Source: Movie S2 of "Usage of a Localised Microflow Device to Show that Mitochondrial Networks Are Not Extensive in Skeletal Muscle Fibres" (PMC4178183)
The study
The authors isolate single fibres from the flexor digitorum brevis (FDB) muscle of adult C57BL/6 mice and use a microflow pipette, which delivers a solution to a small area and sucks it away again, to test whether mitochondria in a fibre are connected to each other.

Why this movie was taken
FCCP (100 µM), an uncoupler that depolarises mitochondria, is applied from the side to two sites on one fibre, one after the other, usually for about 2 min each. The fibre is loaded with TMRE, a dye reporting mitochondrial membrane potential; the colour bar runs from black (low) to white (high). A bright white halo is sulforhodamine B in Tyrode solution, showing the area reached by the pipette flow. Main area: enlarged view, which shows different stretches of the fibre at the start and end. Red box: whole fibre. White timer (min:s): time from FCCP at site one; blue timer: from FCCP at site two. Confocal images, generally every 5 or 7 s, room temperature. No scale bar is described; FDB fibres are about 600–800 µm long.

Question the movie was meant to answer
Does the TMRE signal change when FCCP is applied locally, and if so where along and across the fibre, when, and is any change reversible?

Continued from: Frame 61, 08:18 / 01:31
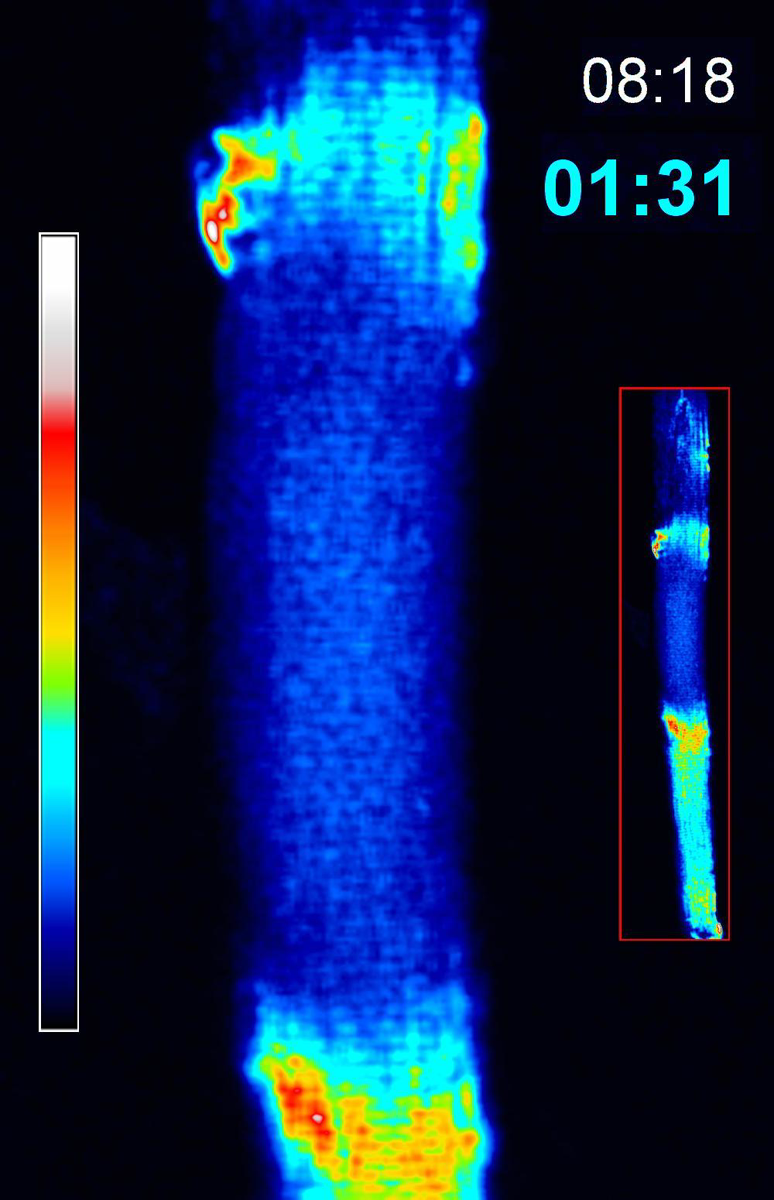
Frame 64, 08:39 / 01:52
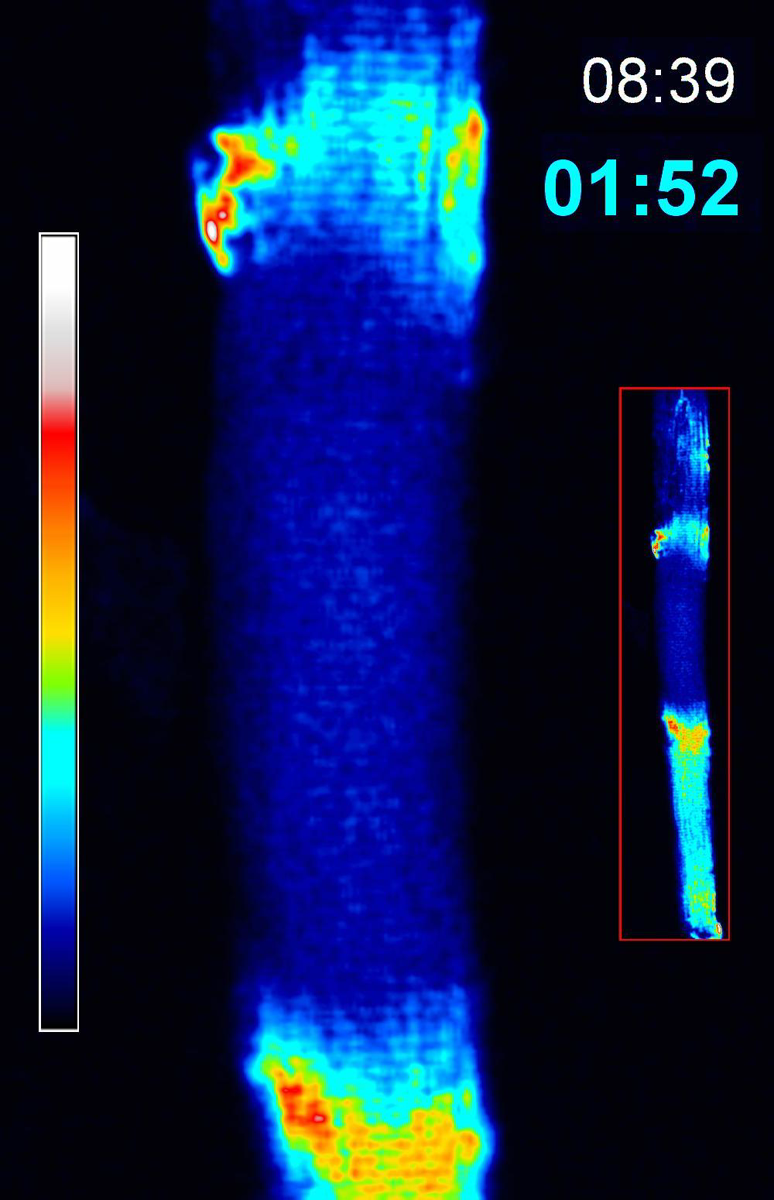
Mitochondria at site two are still depolarised, and the cytosol around them is losing more of its remaining free TMRE. The haze falls most sharply in the first 7 s and then more slowly. It dims almost in proportion across the fibre's width: the core stays brightest and the flanks dimmest, with the same domed profile since about 00:42. That steady dome fits dye diffusing outward and escaping continuously across the sarcolemma. Polarised mitochondria on either side stay bright, so bleaching or focal drift is unlikely to be the main cause. The faint transverse texture fades with the haze, leaving only scattered patches in the core, so it probably reflected dye in or bound to the myofibrils more than preserved potential.

Toward site one, the near-flank cluster and the rows beside it hold or slightly gain dye, and rows deeper in the formerly dark zone gain more, so mitochondria farther inside site one are also polarised. Beyond the opposite border, the rows closest to FCCP lose about another fifth of their dye, probably because FCCP or its effect reaches the margin, while the cluster farther out holds.

Both borders otherwise hold, and the distant fibre stays energised. Clear repolarisation at site two has not begun.

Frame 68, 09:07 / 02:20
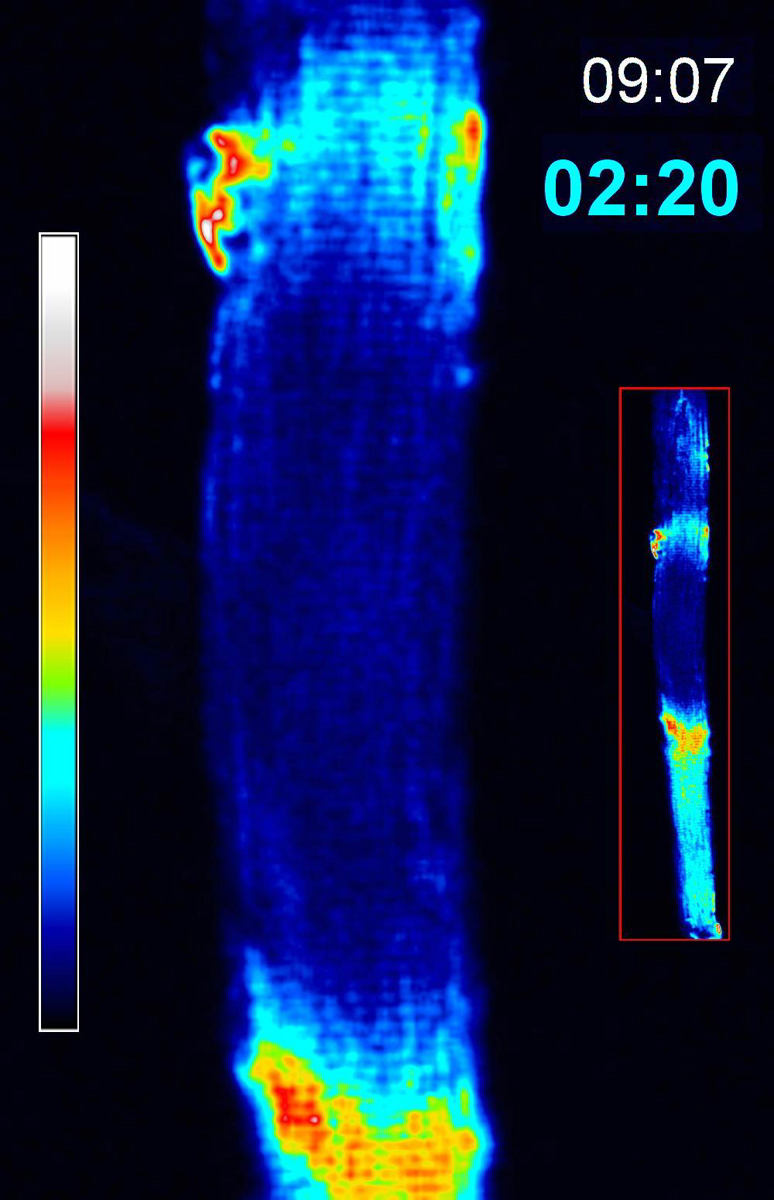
Mitochondria at the margins of site two are beginning to repolarise, probably because FCCP is washing out after its usual 2 min. The near flank bows slightly outward from about 02:06, perhaps as the flow's pressure ends. The first clear uptake comes at 02:13: flank spots regain TMRE just inside site one's border, a faint line appears farther along the exposed edge, and the opposite border advances along the near flank. This flank lost its potential first and now recovers early, as expected if FCCP leaves through the surface, although it also lies close to dye-rich neighbours.

By 02:20 the core's patchy haze has given way to faint lengthwise rows, even as the core grows dimmer by nearly a third. Some mitochondria there are probably drawing in the little dye left while the rest escapes. The bright neighbours have not yet paid for this uptake: the near-flank clusters on both sides of the zone gain about a tenth, and the rows in site one's margin roughly hold. The first dye to return therefore probably comes mainly from the draining haze.

Recovery thus starts at site two as it did at site one, but scarce TMRE again probably understates the recovered potential.

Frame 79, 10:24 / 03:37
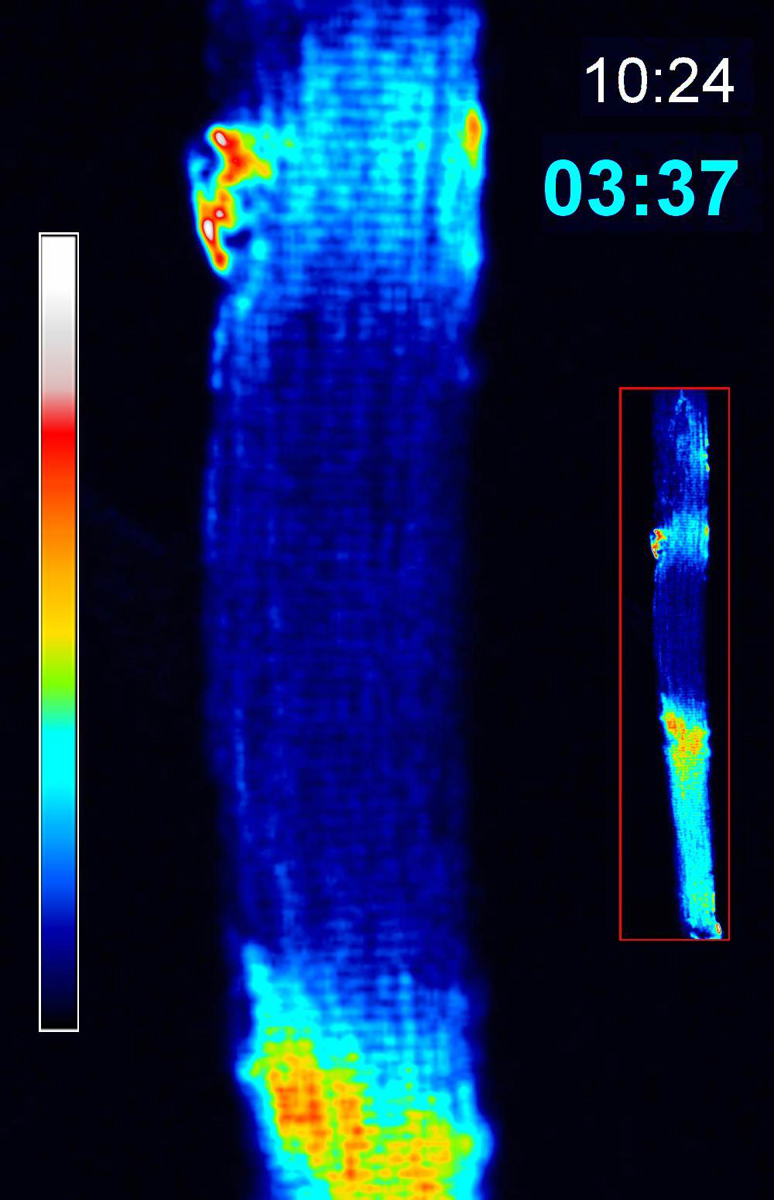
Mitochondria across site two are repolarising, and the sarcomere-linked pattern is returning as it did at site one. Fine transverse rows re-emerge across the formerly hazy interior by about 02:27-02:34, with little gain in overall signal. Their contrast relative to the local mean more than doubles, back to its pre-FCCP value, and then holds. This fits matrices gathering scarce residual dye, so much of their potential has probably returned although TMRE stays near a fifth of its starting level.

Uptake remains strongest toward the flank FCCP reached first. There a lengthwise mitochondrial row brightens gradually, a second grows inward from the longer stretch's border, and rows just inside site one's border strengthen. The far flank stays dim, and a faint patch there vanishes by 02:34. FCCP may wash out more slowly on that side, although a focus shift as flow stops could contribute.

The bright cluster in the longer stretch drops by about a tenth at 02:27 and later regains most of it, which could be a focus change. The rows nearest the zone gain, so that border edges inward by two or three rows. In site one's margin the far-flank rows fade by about a sixth, consistent with giving up dye, while the near-flank cluster and interior rows hold. Depolarisation at the second site is thus substantially reversible, while TMRE refilling lags.

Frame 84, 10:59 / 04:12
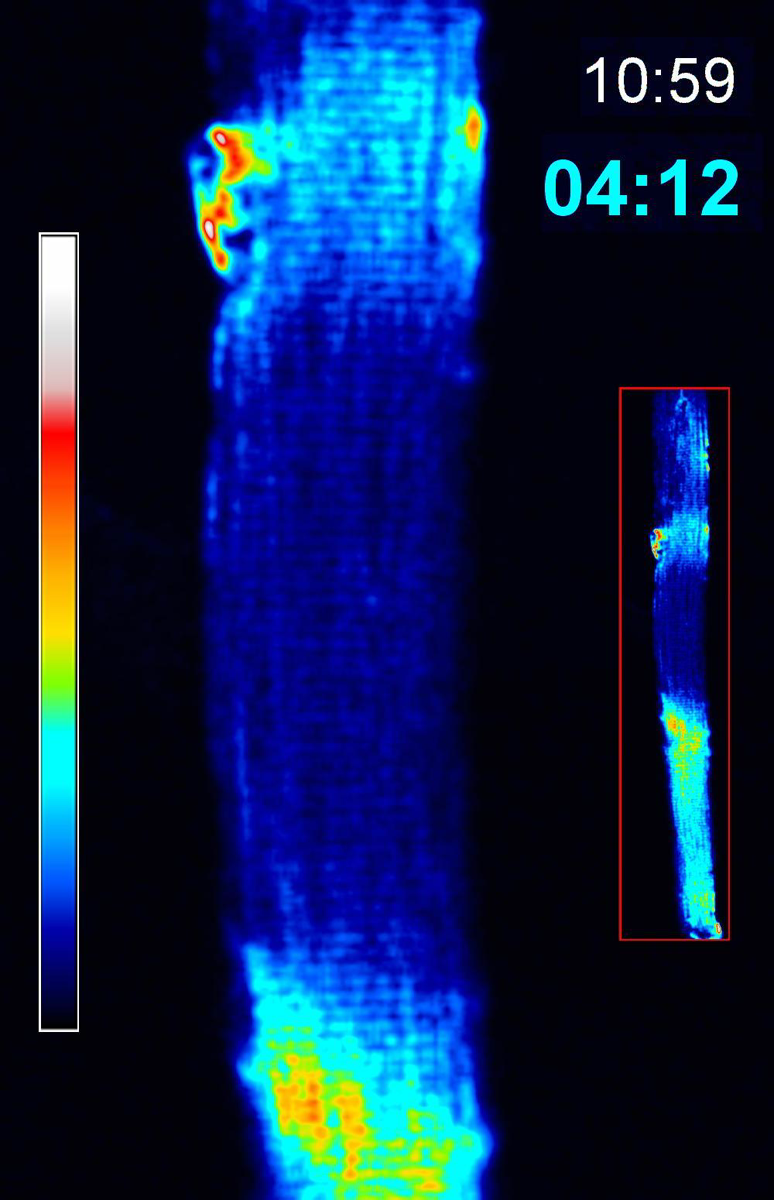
Recovery at site two has reached the same plateau as at site one: its mitochondria keep their faint transverse rows but gain almost no TMRE over these 35 s. Row contrast stays at its pre-FCCP value, so the interior has probably regained much of its potential and now lacks dye. The lengthwise rows near the exposed flank hold, so their earlier growth has not continued, and both borders stay in place.

The clearest change is a small one in polarised donors. The bright cluster in the longer stretch and the rows beside it dim by roughly a tenth, mostly after 03:51, without a matching gain in the depolarised zone. Their dye is probably spreading thinly among polarised neighbours or leaking to the bath, though focus or bleaching could contribute. The flank clusters between the two sites stay strongly loaded, showing how tightly energised mitochondria hold TMRE. Part of site one's interior now also holds clear TMRE rows beyond its old edge, so mitochondria well inside that zone are polarised, although the side nearest the exposed flank is still dim.

Repeating at a second site strengthens the case that mitochondria along this fibre are not one electrical unit. Short-range coupling remains possible, and TMRE alone cannot say whether either interior has recovered completely.

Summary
Mitochondria in this fibre pump protons to hold an inside-negative potential, which traps TMRE in sarcomere-linked rows and edge clusters (-00:35). The sulforhodamine halo marked the flow beside the near flank at -00:21 to -00:14. At site one, FCCP collapsed the potential from that flank inward: the edge lost its pattern by 14 s, partial loss spanned about half the width by 42 s, and nearly the full width was depleted by 02:06. Neighbouring mitochondria gained TMRE, probably recapturing released dye. From about 02:13 the haze dropped and spots and transverse rows returned, but refilling had nearly stopped by 04:12.

At site two, the flank began losing its pattern within 7 s and the rows became a haze by 00:42 (blue clock), which then drained, probably across the sarcolemma and into polarised neighbours. Meanwhile, mitochondria at site one's margin, and later deeper in its interior, reloaded, showing they had repolarised. Site two's margins began recovering near 02:13, and interior rows re-emerged by about 02:34, holding a similar plateau to 04:12. The distant longer stretch stayed energised throughout.

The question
This movie answers most of it. FCCP lowered TMRE locally. Early loss on the exposed flank of site one matched the halo's length, then extended about 3-6 rows past its ends on that flank by 02:06, and up to about nine rows in mid-fibre. At site two the loss reached roughly 7-10 rows past the halo by 01:52. Across the fibre's width, loss took tens of seconds to two minutes. Mitochondria beyond the borders mostly gained dye and kept their signal, so the fibre's mitochondria are not one long electrical unit. Coupling over a few rows lengthwise, or across the fibre, remains unresolved because FCCP diffusion could produce the same spread. The change is substantially reversible: at both sites row contrast, relative to the local mean, returned close to its pre-FCCP value, although TMRE itself stayed near a fifth. Dye shortage hides whether the interiors repolarised completely.

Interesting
1. Mitochondria in site one refilled strongly only when site two released dye, first at the margin and then in rows well inside. TMRE supply probably limited the earlier plateau. I am fairly sure for these regions, less so for the side nearest the exposed flank, which stayed dim. Keeping TMRE in the bath, or re-adding it after washout, would test this.

2. The dye crest crossed site two slightly sooner (14 s against 21 s) and its rows had lost about half their contrast by 14-28 s, yet in the core TMRE fell to half at about 84 s at both sites. The signal's decline therefore probably reports dye escaping from the fibre more than the speed of depolarisation. I am moderately confident. A faster, non-redistributing report of mitochondrial potential, with the stream tracked throughout, would help.

3. The untreated short end was dimmer by about a third after the break before 06:12, then stayed steady, while the longer stretch brightened slightly. A change of focal plane may explain much of it; dye loss or partial depolarisation are alternatives. I am sure of the dimming, unsure of the cause. A z-stack, vehicle flow at the same site, and a potential-insensitive mitochondrial marker with TMRE re-addition could separate these.

